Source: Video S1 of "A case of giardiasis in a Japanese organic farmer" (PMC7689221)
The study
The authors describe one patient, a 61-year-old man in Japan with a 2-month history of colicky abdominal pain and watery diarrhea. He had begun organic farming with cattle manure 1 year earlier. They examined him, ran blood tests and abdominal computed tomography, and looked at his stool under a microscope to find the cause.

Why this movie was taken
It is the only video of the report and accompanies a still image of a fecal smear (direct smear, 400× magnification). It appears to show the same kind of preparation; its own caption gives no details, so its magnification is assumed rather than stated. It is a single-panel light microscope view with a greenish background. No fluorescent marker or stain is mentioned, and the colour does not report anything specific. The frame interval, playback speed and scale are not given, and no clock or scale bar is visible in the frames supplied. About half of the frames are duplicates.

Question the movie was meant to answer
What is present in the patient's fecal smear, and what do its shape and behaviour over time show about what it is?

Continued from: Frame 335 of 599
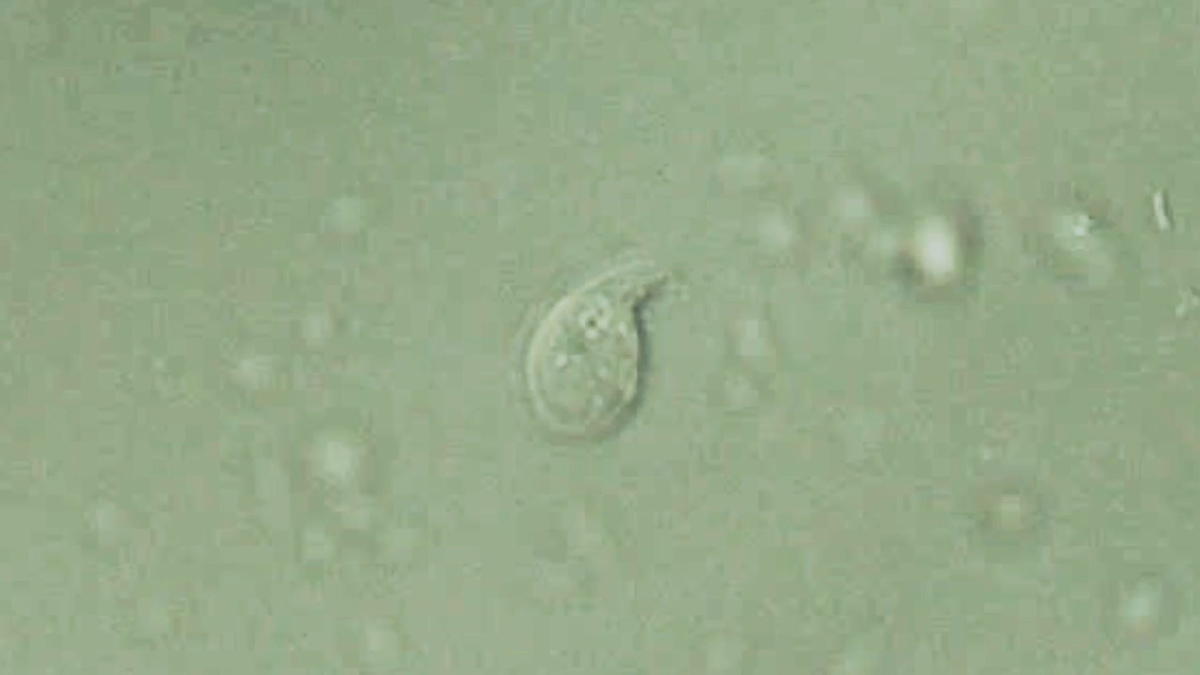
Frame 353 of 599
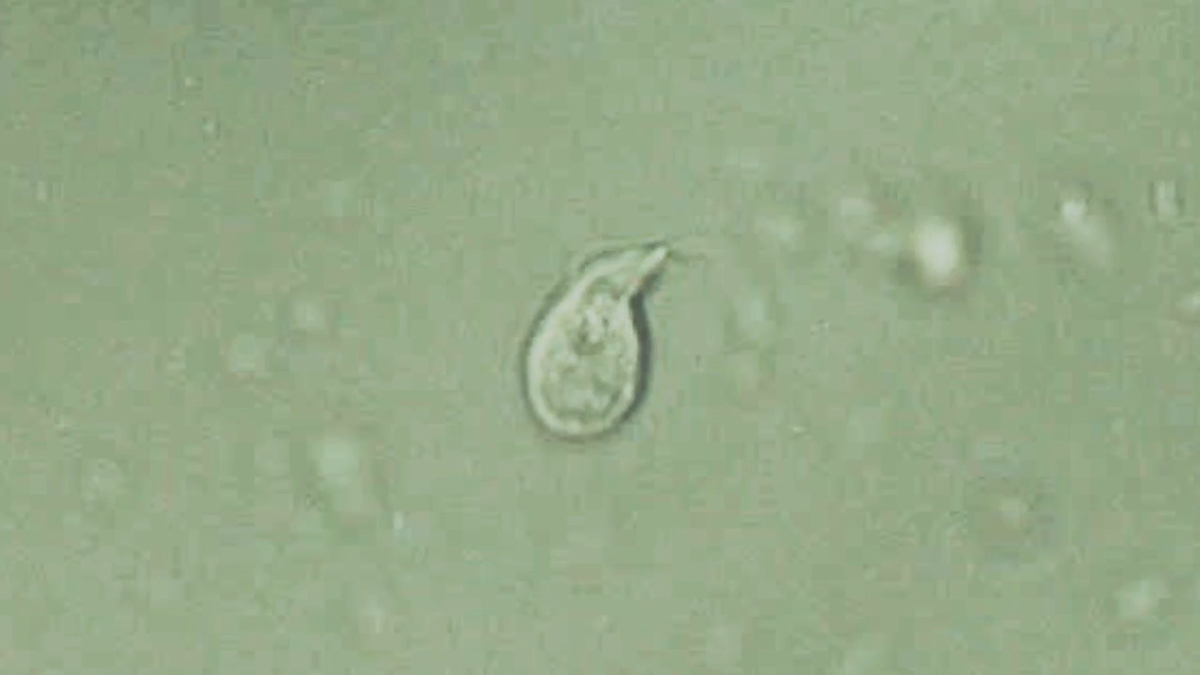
The cell partly opens its tail hook, so the long-held bend was a reversible posture and the tail was not permanently stuck along its length. As focus returns, the continuous refractile margin comes back and the forward granules fade, confirming that the earlier paling was optical. The tail base then narrows at the outer shoulder, and within about three frames the tail swings from nearly crosswise to a straighter, oblique point. The front stays in place, so something still holds it or the stroke gives no net travel.

A thin contour now stands clear of the outer shoulder and runs toward the tip, with a narrow gap between it and the tail. In a Giardia trophozoite this could be a posterolateral flagellum swept back along the tail, or the edge of a flattened tail that has twisted. Short filaments still diverge beyond the tip, probably caudal flagella. The dark spot and bright streaks near the tail base persist in altered form, but identify neither a median body nor paired nuclei.

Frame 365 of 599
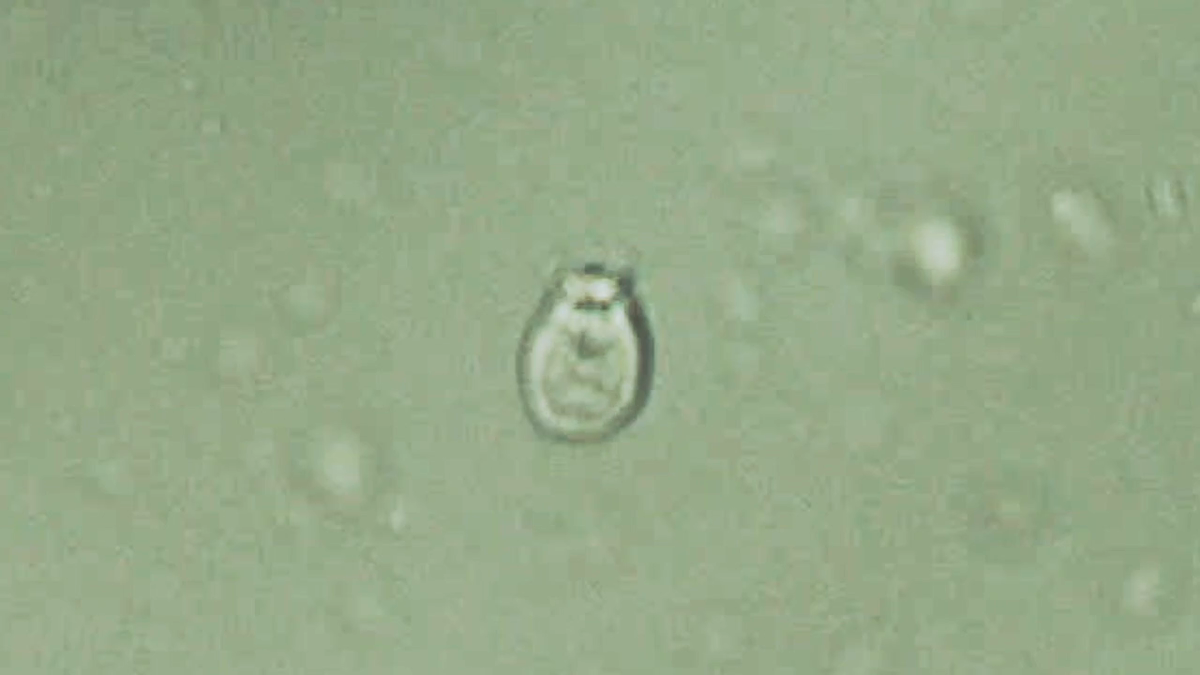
The cell switches from a sideways tail bend to a fold out of the plane of view, so its tail can bend in at least two directions. The tail first curves slightly back toward its old hook, with a filament trailing beyond it. It then shortens, swings into line with the body, and within a few frames becomes the blunt, refractile cap seen in earlier folds, which holds through the current frame. A roll of the whole body could also turn a side bend out of view, but the front stays put and its dark spot persists, so local flexion explains more.

In other work, Giardia trophozoites flex the tail both laterally and dorsally, so this repertoire fits, although I cannot tell which face is dorsal.

A dark crosswise band appears beneath the cap as the fold forms, separate from the persistent spot. The second band I noted early on was therefore probably the optical edge of the fold, not an organelle. The filaments disappear with the tail, suggesting that they are carried with it, as caudal flagella would be.

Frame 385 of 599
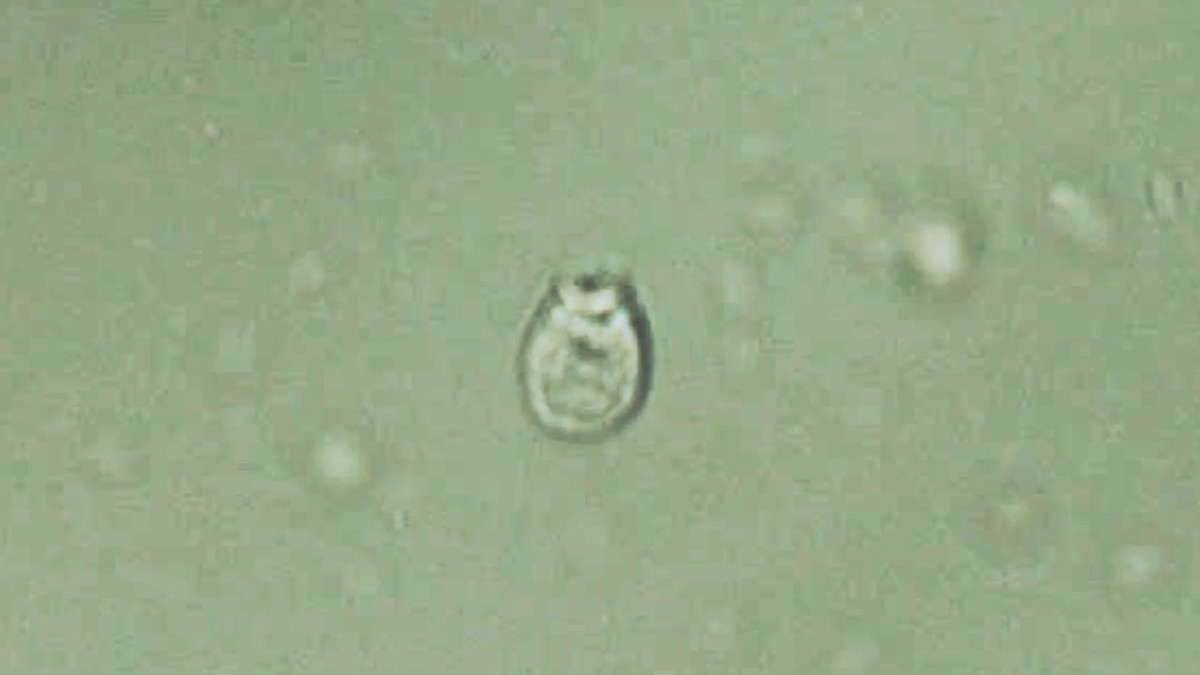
The cell holds its tail folded throughout this interval and tightens the fold slightly. The refractile cap draws a little closer to the body between the early and middle sampled moments and then stays there, while the broad front keeps its place and outline. The out-of-plane fold can therefore be a held posture, like the earlier side hook, and not only a passing stroke. In a Giardia trophozoite, sustained tension or locking along the caudal microtubules could hold it, but a stuck tail tip would look the same.

The dark band beneath the cap thins and shifts to one side as the fold tightens, which fits my reading of it as an optical edge of the fold. The persistent spot stretches into an oblique bar, much like the one seen at the start, when the tail was probably also folded. A real median body seen at a new tilt could do this, but the front also looks more granular, so slight refocusing may contribute. Flagella and paired nuclei remain unresolved.

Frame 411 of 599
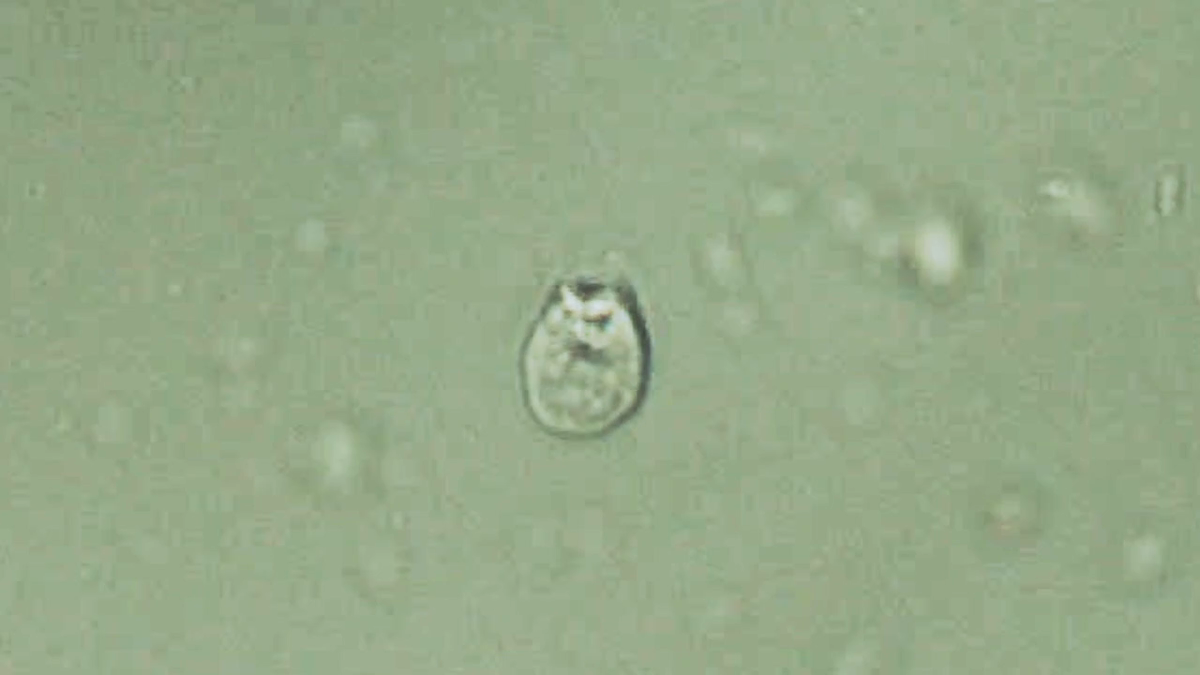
The cell keeps its tail folded at every sampled moment, so this out-of-plane fold is a sustained posture, while the folded end is subtly rearranged. The single refractile band beneath the cap gradually divides into two bright lobes around a dark notch. In a Giardia trophozoite this could be the tail twisting or tilting slightly within the fold. The margin also thins and nearby debris softens, so a small focus shift probably contributes.

Faint, short projections appear beyond the cap from about midway, and their apparent position varies. They could be flagella still moving while the tail is held, but they are close to the limit of detection and show no traceable beat. If real, they qualify my earlier statement that the filaments vanish with the tail: some may only have gone out of focus.

The oblique dark bar persists as the cap changes, which modestly favours an internal structure, such as a median body, over an edge of the fold. The front stays in place, and paired nuclei remain unresolved.

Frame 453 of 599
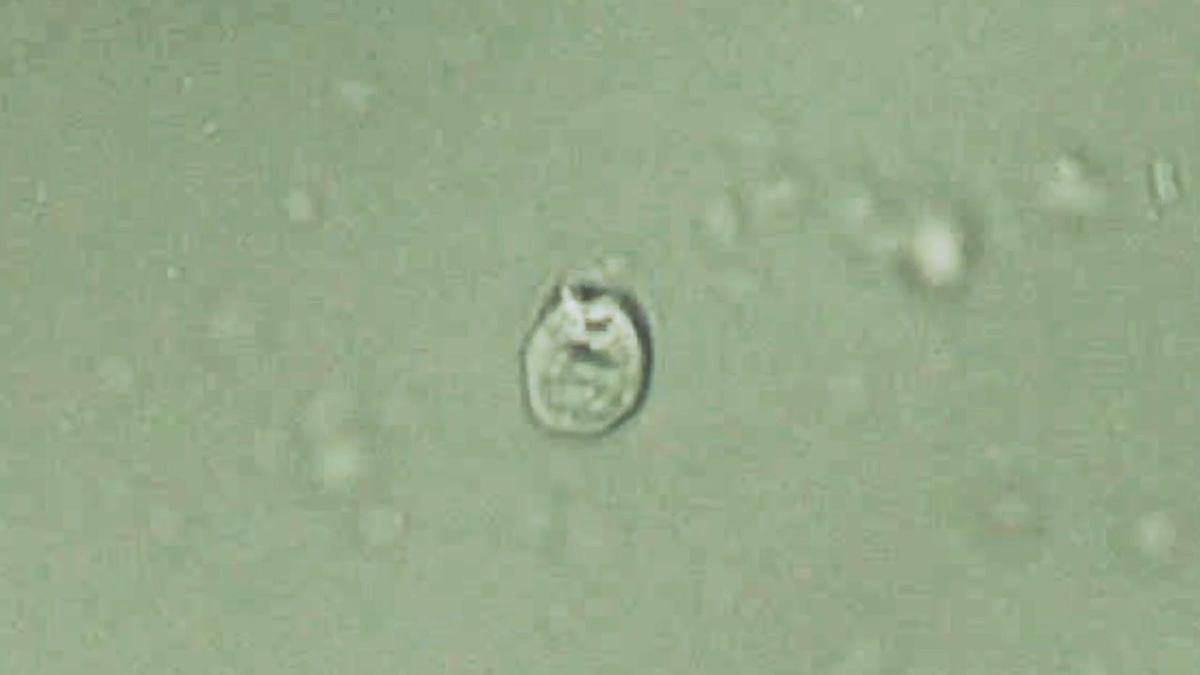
The cell stays put with its tail folded while nearby suspended particles slip slowly past toward its tail side, in the same direction as earlier, which supports an anchored cell. Large debris also stays fixed and is probably stuck to the glass. A freely suspended cell at the same depth should drift too, although flow is slower close to the glass. A Giardia trophozoite could be gripping with its ventral disc, but passive sticking would look the same.

The faint projections beyond the cap weaken and return, as flagella moving through focus might. The rhythmic beat that ran at the tail base throughout the side hook is not detectable in this folded pose, so it has either paused or is hidden beneath the body. Late in the interval, the oblique bar becomes more crosswise and a shorter bar sharpens between it and the cap. Giardia can have one or two median bodies, but a slight tilt or the edge of the fold could also produce the second bar. Paired nuclei remain unresolved.

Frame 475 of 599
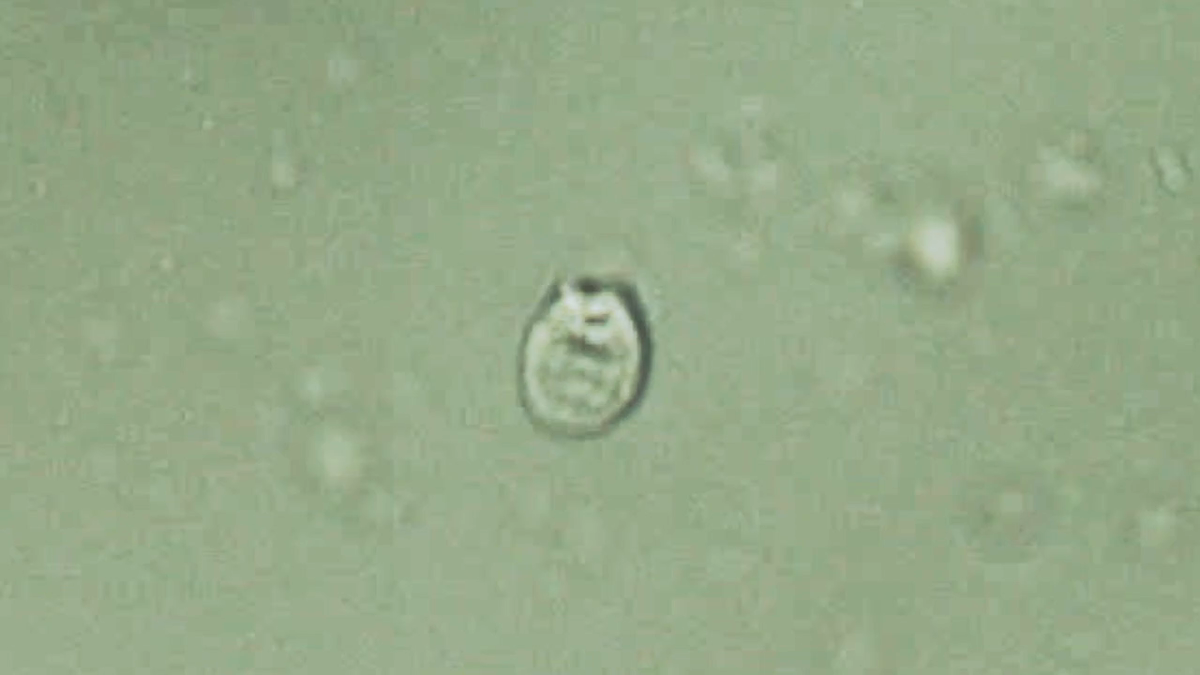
The cell is still holding its tail folded and its front in place against a continuing slow flow, so its posture and anchorage are stable here. Suspended particles keep slipping toward its tail side, and those several body lengths away move about as far as closer ones. That points to bulk flow in the smear rather than a current driven by the cell's own flagella, which should weaken with distance. The flow does not visibly turn the cell, as expected if a Giardia trophozoite grips with its ventral disc, although passive sticking remains possible.

Beyond the cap, a faint projection is clearest to one side, then becomes broader and fainter. This could be flagella still moving while the tail is held, but no beat is traceable. The two dark bars persist while the cap barely changes. They could be paired median bodies, but this may only mean that a constant fold gives constant optical edges, so it does not settle their identity.

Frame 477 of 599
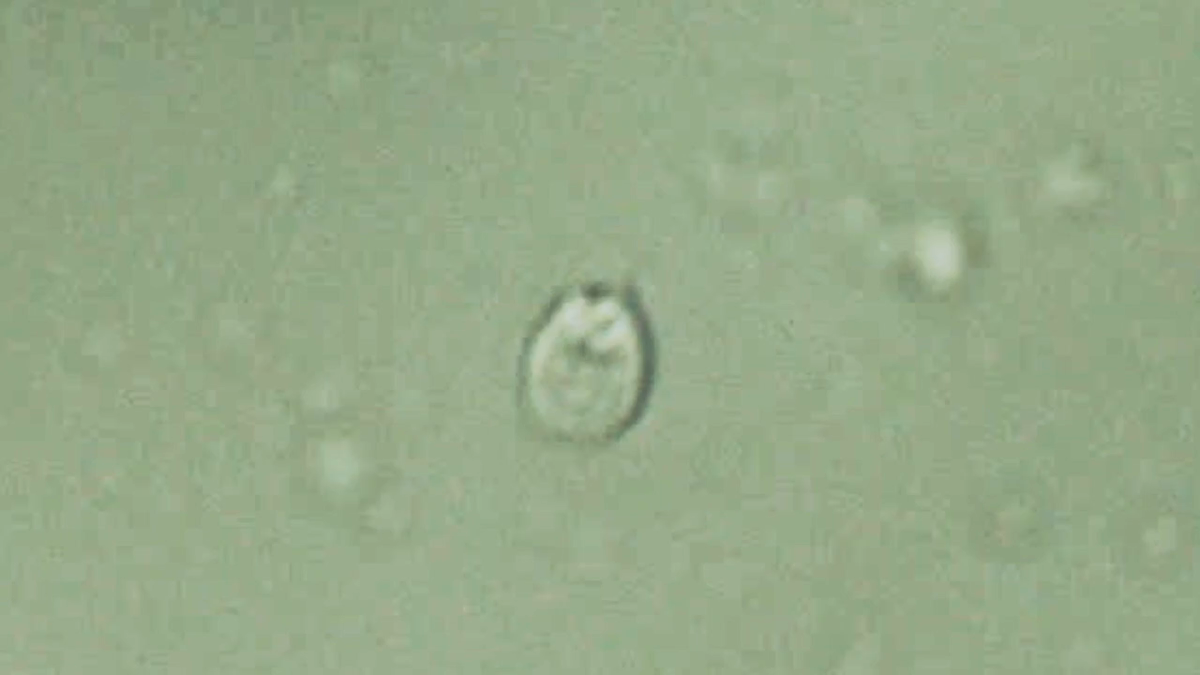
The cell keeps its tail folded; its blurred look here comes from a brief disturbance of the preparation rather than a change in the cell. Within two frames the cell, the large stuck debris and other particles all soften together and the field shifts, mainly toward the cell's front. The cap seems narrower and the flank beside it steeper, but this is expected when the focus leaves the edge of a bent tail, and the tail has not reopened.

The two dark bars fade in the same two frames, the shorter one breaking up and the larger one shrinking to an irregular spot. Since the whole image loses contrast, their fading says little about whether they are paired median bodies or optical edges of the fold. The cell moves with the stuck debris, so it has not let go: a Giardia trophozoite gripping with its disc and one passively stuck would both be carried along like this. No flagella or nuclei can be judged at this moment.

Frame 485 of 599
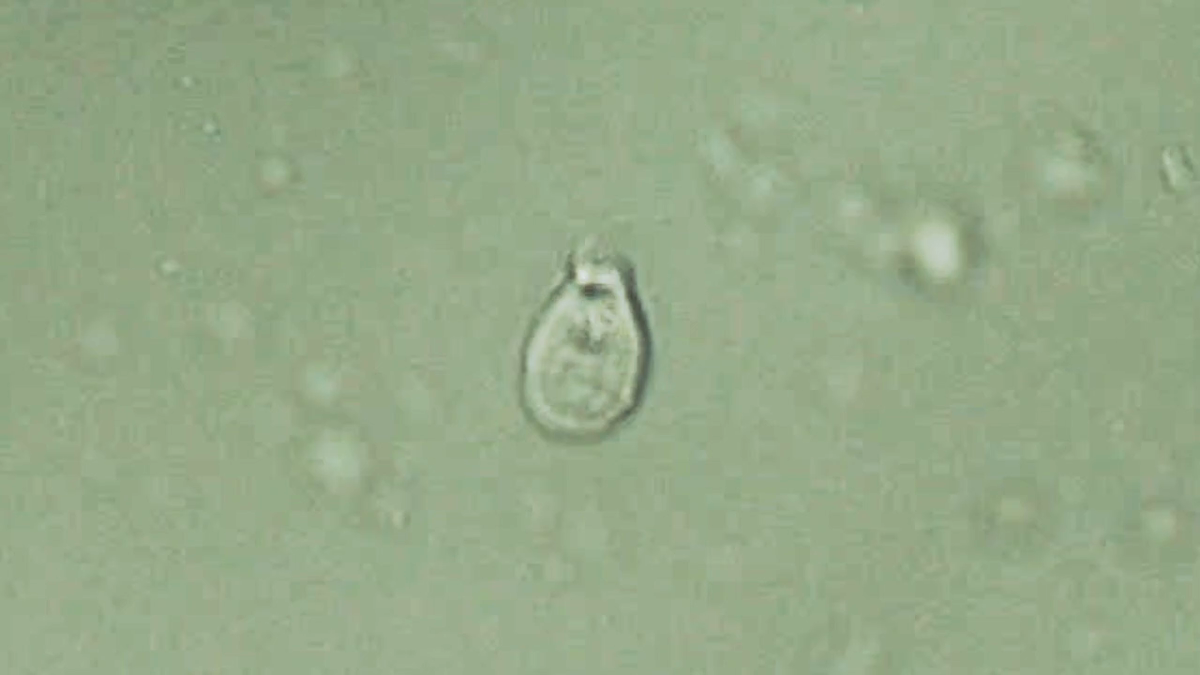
The cell ends its long fold with a fast tail stroke and at once refolds, so its tail was neither stuck nor locked. The cap and both dark bars first look sharp and unchanged, then faint projections appear beyond the cap. Within about two frames the tail is fully out as a tapered point, with fine paired filaments swept to one side beyond it, and one frame later it has shortened to a blunt, refractile neck that holds into the current frame. The front keeps its place relative to large debris, so the stroke gives no visible travel. This brief opening after a long hold fits active flexion by a Giardia trophozoite, probably using its caudal microtubules, with the front still anchored or stuck.

The filaments come into view only as the tail swings out, as caudal flagella carried on the tail would. When the tail extends, the larger bar shrinks to a spot; as it refolds, a dark band appears below the neck. Folding therefore shapes much of this pattern, weakening the median-body label. No flagellar beat or paired nuclei are resolved in so short a stroke.

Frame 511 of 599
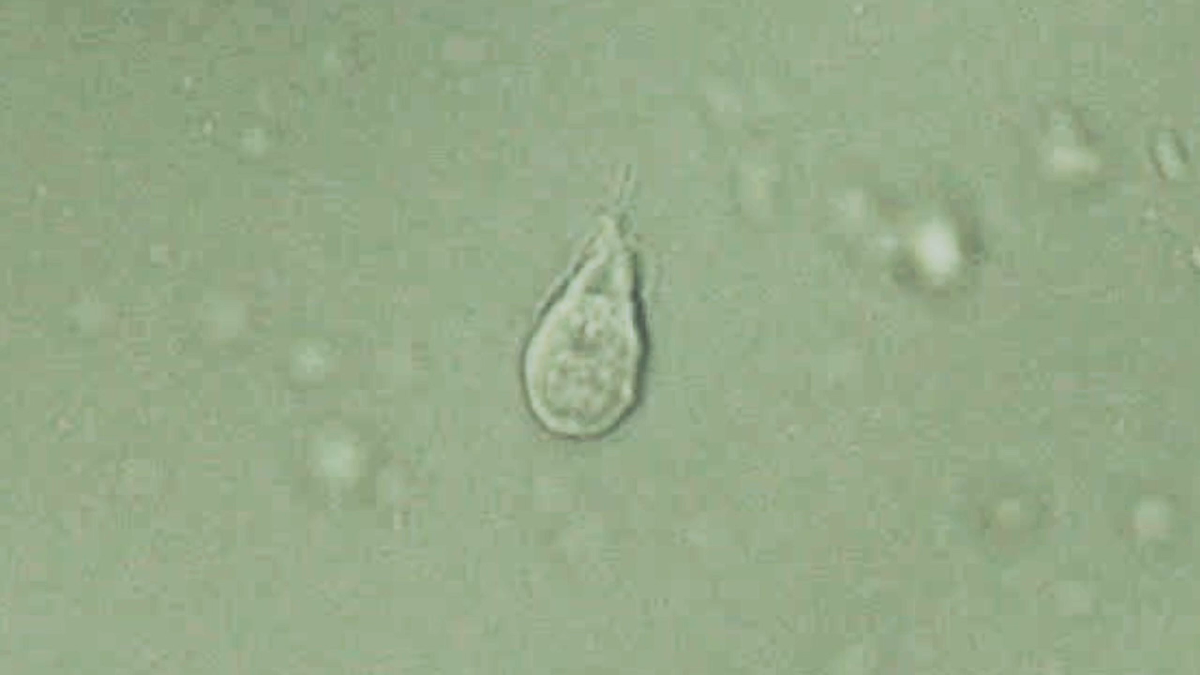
The cell opens its tail within a frame and then keeps it mostly extended, interrupting this with brief dips back into the fold. At least one dip is a full fold to a blunt, refractile neck, and two are partial; each is over within about one or two frames. The cell has thus gone back to repeated fast strokes after its long fold, as in its earliest activity, but its front now stays put. In a Giardia trophozoite this would mean caudal microtubules or axonemes repeatedly bending the tail while the front stays anchored, by its disc or by sticking.

Two fine, nearly parallel filaments project from the tip, the clearest evidence yet for a caudal flagellar pair. They lean one way, come upright and then lean the other way by the current frame, so they or the tail tip are moving. Short curved filaments also come and go along the flanks of the tail, well below the tip, which fits a second pair such as ventral or posterolateral flagella.

The dark band beneath the fold appears with each dip and fades as the tail opens, further evidence that it is an optical edge. The deeper spot persists and could be an organelle. Small particles keep drifting toward the tail side; paired nuclei are still unresolved.

